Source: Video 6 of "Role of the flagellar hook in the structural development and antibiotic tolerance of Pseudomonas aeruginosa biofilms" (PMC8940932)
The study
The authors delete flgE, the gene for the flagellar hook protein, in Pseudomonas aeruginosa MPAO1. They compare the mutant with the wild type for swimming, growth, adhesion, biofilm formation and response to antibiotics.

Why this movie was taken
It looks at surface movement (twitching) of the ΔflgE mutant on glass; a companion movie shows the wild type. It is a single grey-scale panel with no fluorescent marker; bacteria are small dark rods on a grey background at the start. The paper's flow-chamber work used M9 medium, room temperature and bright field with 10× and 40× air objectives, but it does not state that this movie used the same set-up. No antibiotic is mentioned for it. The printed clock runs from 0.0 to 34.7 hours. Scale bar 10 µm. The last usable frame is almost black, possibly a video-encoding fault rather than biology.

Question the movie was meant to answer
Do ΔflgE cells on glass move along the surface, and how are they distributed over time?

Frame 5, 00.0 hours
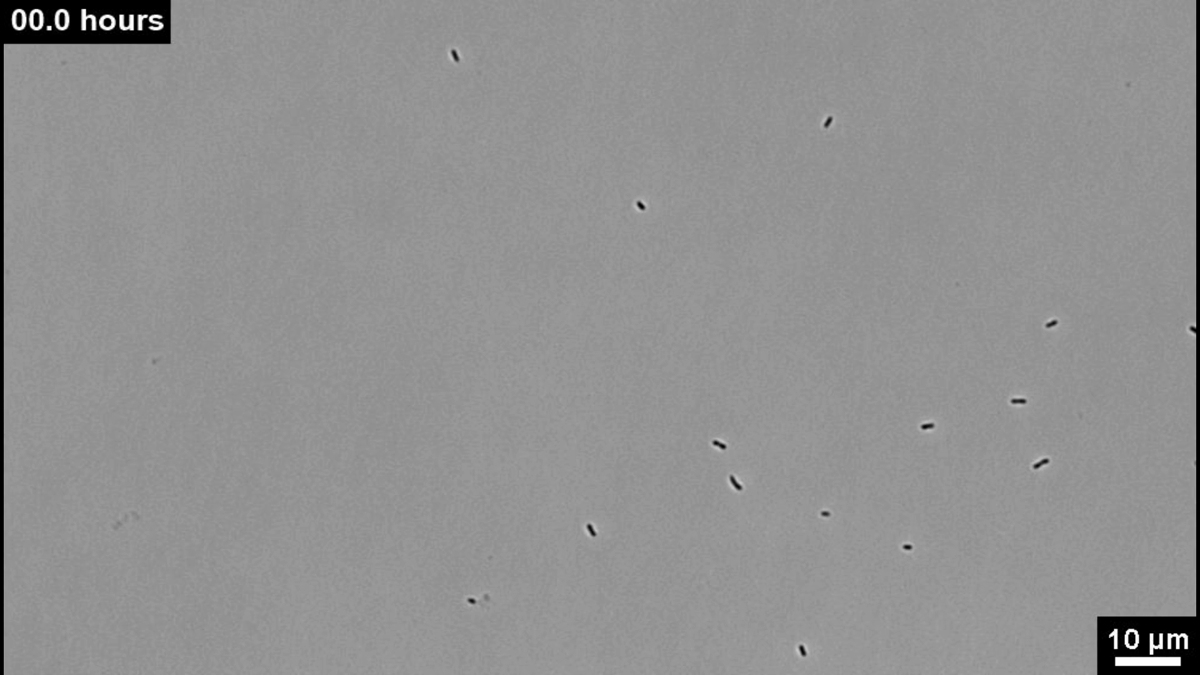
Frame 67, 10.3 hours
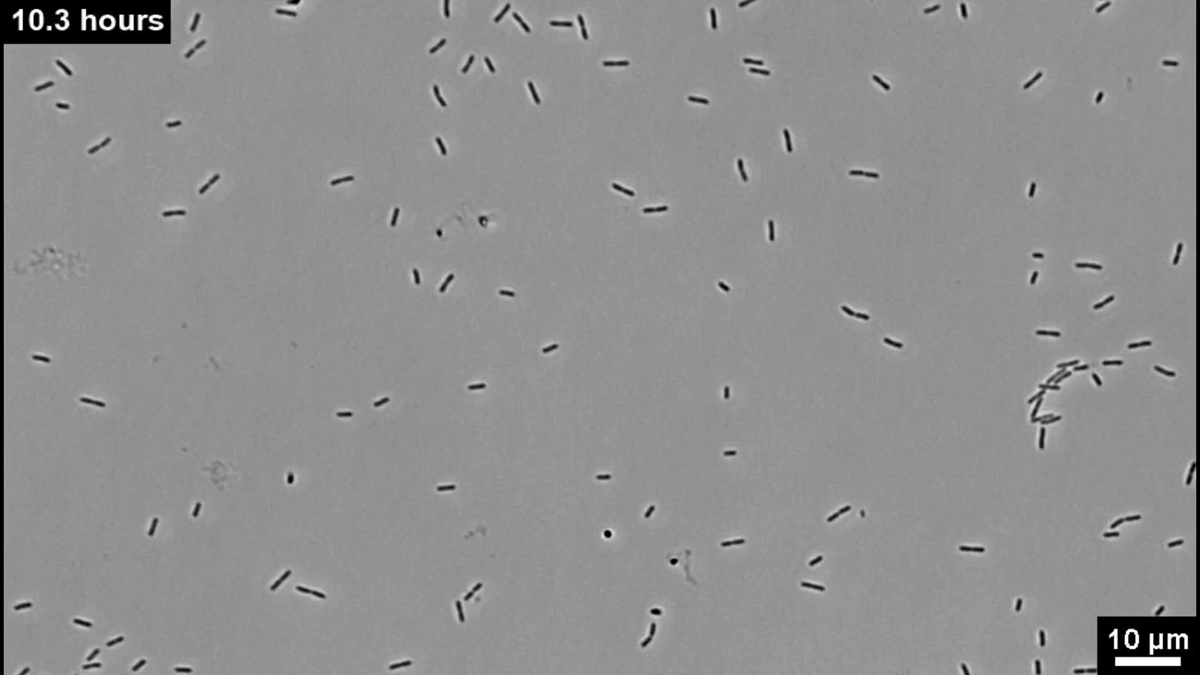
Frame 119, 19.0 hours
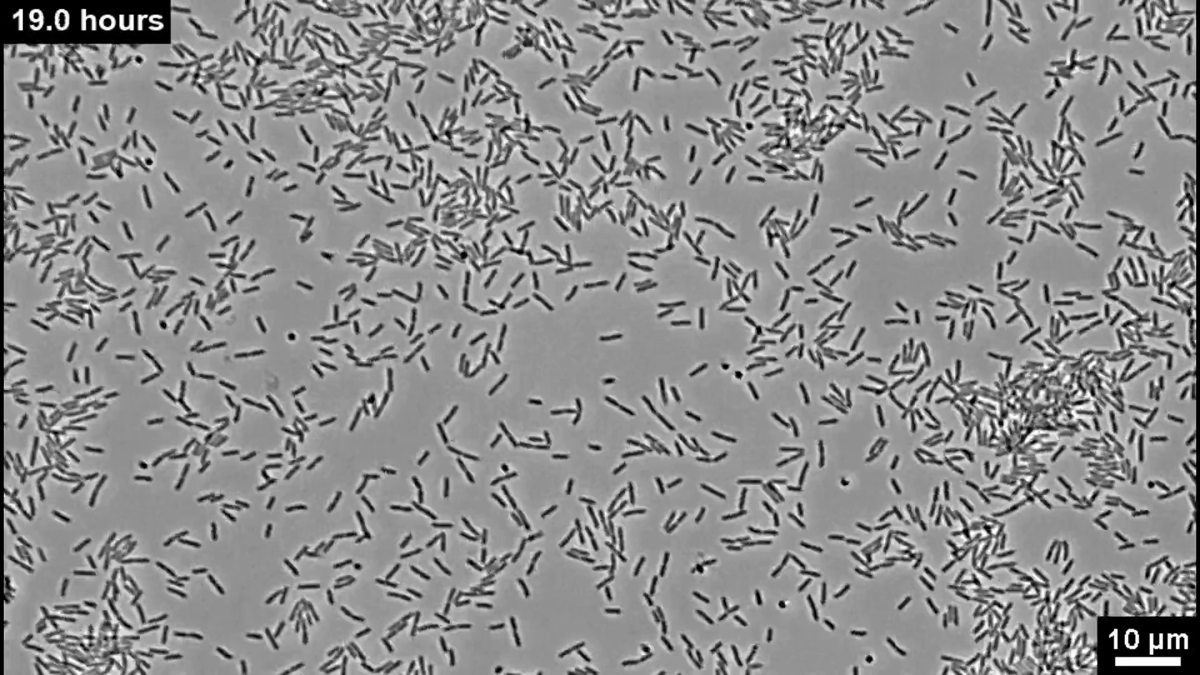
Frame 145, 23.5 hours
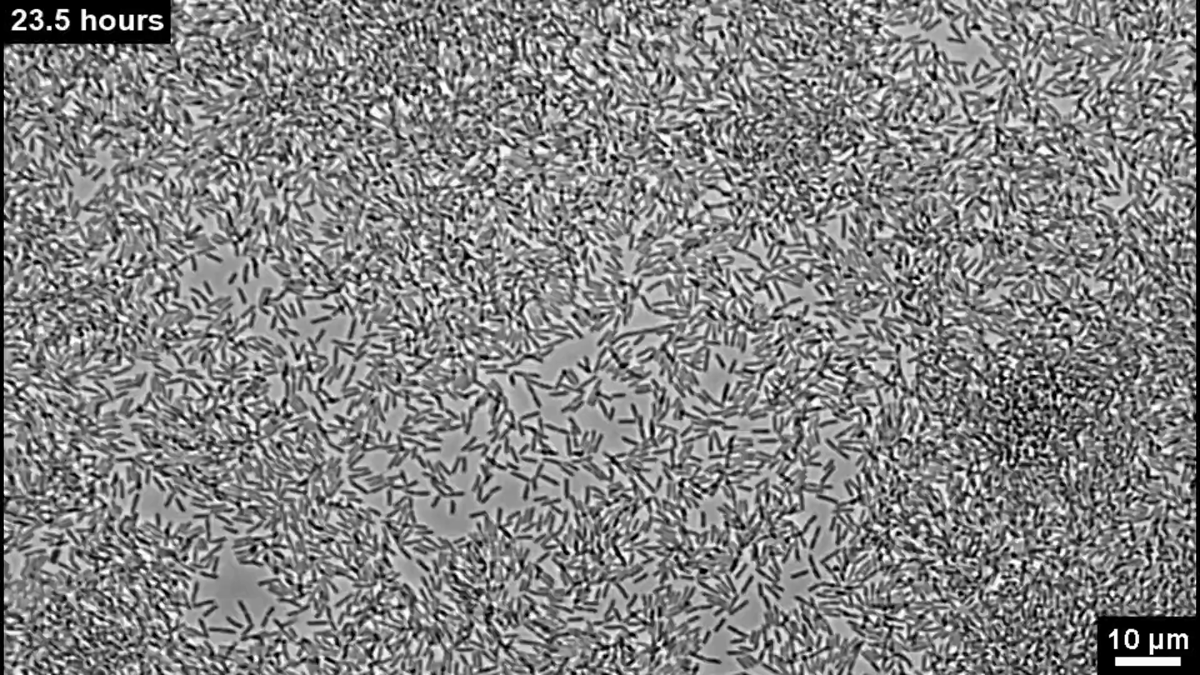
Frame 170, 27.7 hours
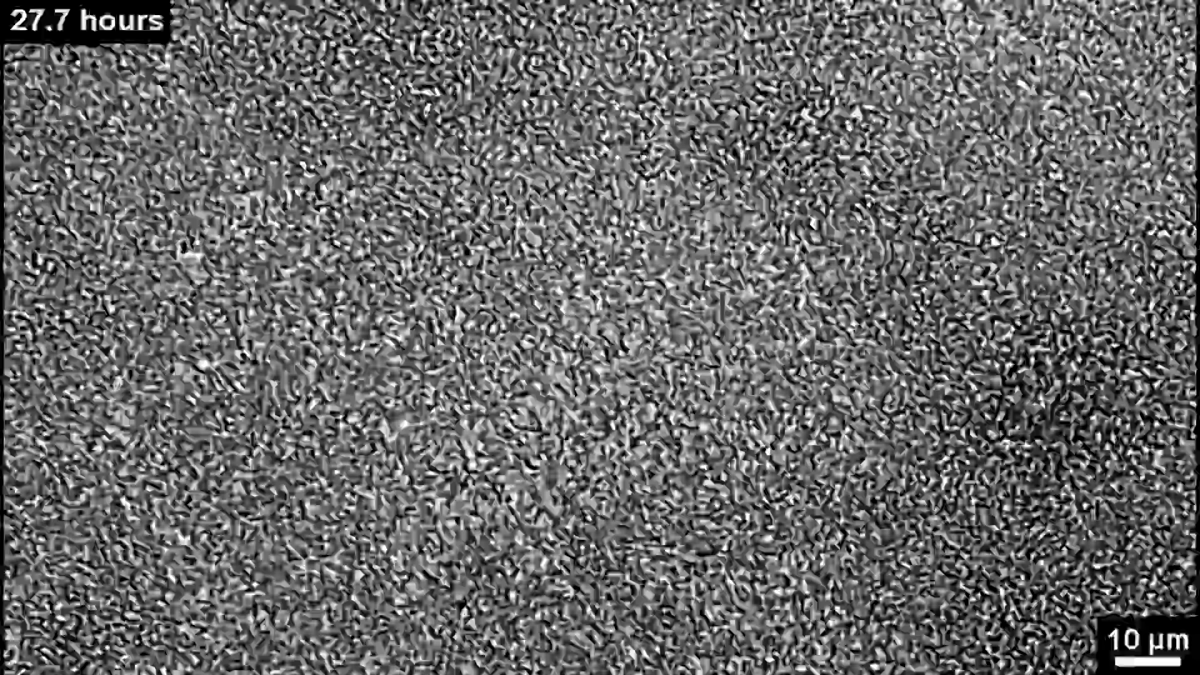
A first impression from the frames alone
A dormant founder seems to be carried several µm beside an active rod. Frames: the tiny founder keeps its place from 0 to 9.8 h. At 9.8 h a normal rod lies end-on to it. By 10.3 h a rod and the small body are still neighbours, but both appear about 5 µm further along. By 10.8 h the small body has moved again and the rod is no longer touching; afterwards a similar small body stays nearly still to at least 12.7 h and possibly 15.7 h. The notes only say it stayed put for about 10 h. Known: retracting type IV pili can pull on whatever they grip. Inference: a moving rod may push or drag an inert neighbour, a natural force probe that fits pilus-driven movement. Detachment and resettling, or confusion with another particle, remain possible.

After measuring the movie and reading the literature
A still speck shifts as bacteria crawl past
A tiny body that sat still on the glass for almost ten hours jumped 5 µm and then 2.3 µm while crawling Pseudomonas cells overlapped it or lay close by, but this is one body with few events, and frames ten minutes apart cannot show whether it was pushed, pulled, or loosened and carried by flow.

The tests that would settle this could not be run: second-scale imaging, beads, a pilus mutant and a no-flow control. The one statistical test that controls for crowding came out weak.

A very small pale body sits on the glass from the start and does nothing for almost ten hours. Rods pass within about a micrometre without effect. At frame 65 a dividing rod overlaps it. Ten minutes later it lies 5.1 µm to the right. After one frame of rest, with a rod 1.7 µm away, it is 2.3 µm further down and the rod has left. It then rests until frame 96 and creeps by about 2 µm among crowding rods.

The move is real. The body is the only object of its size and paleness in the field on both sides of the jump, and stationary references do not shift. Steps above 4 px occur in 3 of 23 intervals with a neighbour within 1.9 µm and 0 of 70 without (p = 0.014). But most of the 70 precede the arrival of rods. From frame 58 the comparison is 3 of 23 against 0 of 18, p about 0.17 by hand, and the cut-off was chosen afterwards. Twenty of 23 close passages did nothing.

Support from other bodies is thin. A dark particle in this movie shifted once under a rod (1 of 7 close intervals, 0 of 54 others). In the wild-type movie one of four bodies shifted with passing rods. A debris fleck I first counted was an identity switch and is withdrawn. A dark sphere and wild-type body c held their places through many contacts. Nothing here is specific to the hook mutant.

The reader's image of a rod carrying the body alongside is not what the frames show: the adjacent rod moved about 6 px while the body moved 32, and afterwards 2.4 µm separated them. A shove, a drag, a pull by pili, or loosening followed by flow all remain. The paper's chamber runs left to right and the first jump went right, but the second went down, and flow is not stated for this movie.

The source paper says only that the mutant twitches well. The nearest opened work has twitching Acinetobacter moving E. coli; P. aeruginosa invading S. aureus is close. What remains is a small single-body example on glass. Rod involvement is likely, about 75%; pili as the cause and dormancy of the body are untested.

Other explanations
1. A rod shoves or drags the body with its cell surface: about 30%. For: overlap in frame 65. Against: rod moved about 6 px, body 32 px, though a return trip within 10 min is possible.
2. A rod loosens it and flow carries it, then it resettles: about 25%. For: first jump almost purely rightwards; the flow chamber runs left to right; rods drift rightwards by 0.4-1.4 px per frame. Against: second jump is downwards; flow in this movie is not stated.
3. Direct pulling by pili: about 15%. For: gaps of about 2 µm are within ordinary pilus reach (established knowledge). Against: no direct evidence, and the body ended farther from the rod.
(Unspecified rod involvement makes up the remaining 5% of the 75%.)
4. Spontaneous release and resettling, the rod being coincidental: about 17%. For: time-matched association not significant. Against: 0 of 70 intervals without a close neighbour show a jump.
5. The body is alive and moves by itself: about 5%. Against: no growth or solitary move for about 10 h.
6. Another particle, stage shift or codec artefact: about 3%. Against: only object of its class, steady references; codec bumps every five frames do not move an object by 32 px.

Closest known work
PMC6959979 (passages opened), nearest: twitching Acinetobacter baylyi move non-motile E. coli; needs pilTU; authors attribute expansion to cells bumping and pushing. Same: pilus-driven cells displace non-motile bodies. Differs: dense two-species colony on agar. 
PMC6910820 (opened): P. aeruginosa invades and disrupts S. aureus colonies through type IV pili. Same organism; differs as chemotactic interspecies invasion. 
PMC9849799 (opened): S. aureus rides on swimming P. aeruginosa; a fliA mutant carries about 100 times less. Same carrier; differs in motor and liquid setting. 
PMC12376047 (opened): non-motile Pseudosulfitobacter, and bacteria-sized objects, moved by gliding Cellulophaga. Different motor. 
PMC10434198 (abstract only): gliding Capnocytophaga transports phages and non-motile microbes.
What is left as new is only scale and setting: single low-density cells and one small body on glass. Eight searches were made.

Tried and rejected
Different particle: rejected. Field shift: rejected. Rod and body moving together: not supported.
Withdrawn on re-check: the debris fleck at (486, 597). Its 15.6-px step at frames 47-48 is an identity switch, because a check tracks that fleck in place to frame 61 and a second speck at (475, 603) from frame 48. Its close 'neighbour' is also mostly static debris.
Withdrawn: the pooled count over six bodies (0 of about 267 against 7 of about 154), because it included that debris.
Excluded: wild-type body a, whose 24-px steps after frame 123 look like switches to an adjacent speck and whose gaps probably include the image border; it held its place through contacts at 96-104. Wild-type body d: one 4.9-px step across missing frames, unreliable. Wild-type body c: 0 steps >4 px in 28 close intervals (against a general rule).
Excluded: dark sphere near (463, 255), with 20 of 37 frames missing; core detection keeps it within about 5 px in frames 74-124 despite rods, again against a general rule.
Excluded as inert controls: (725, 450), which grows and divides by 84-85, and (640, 205), which moves alone.

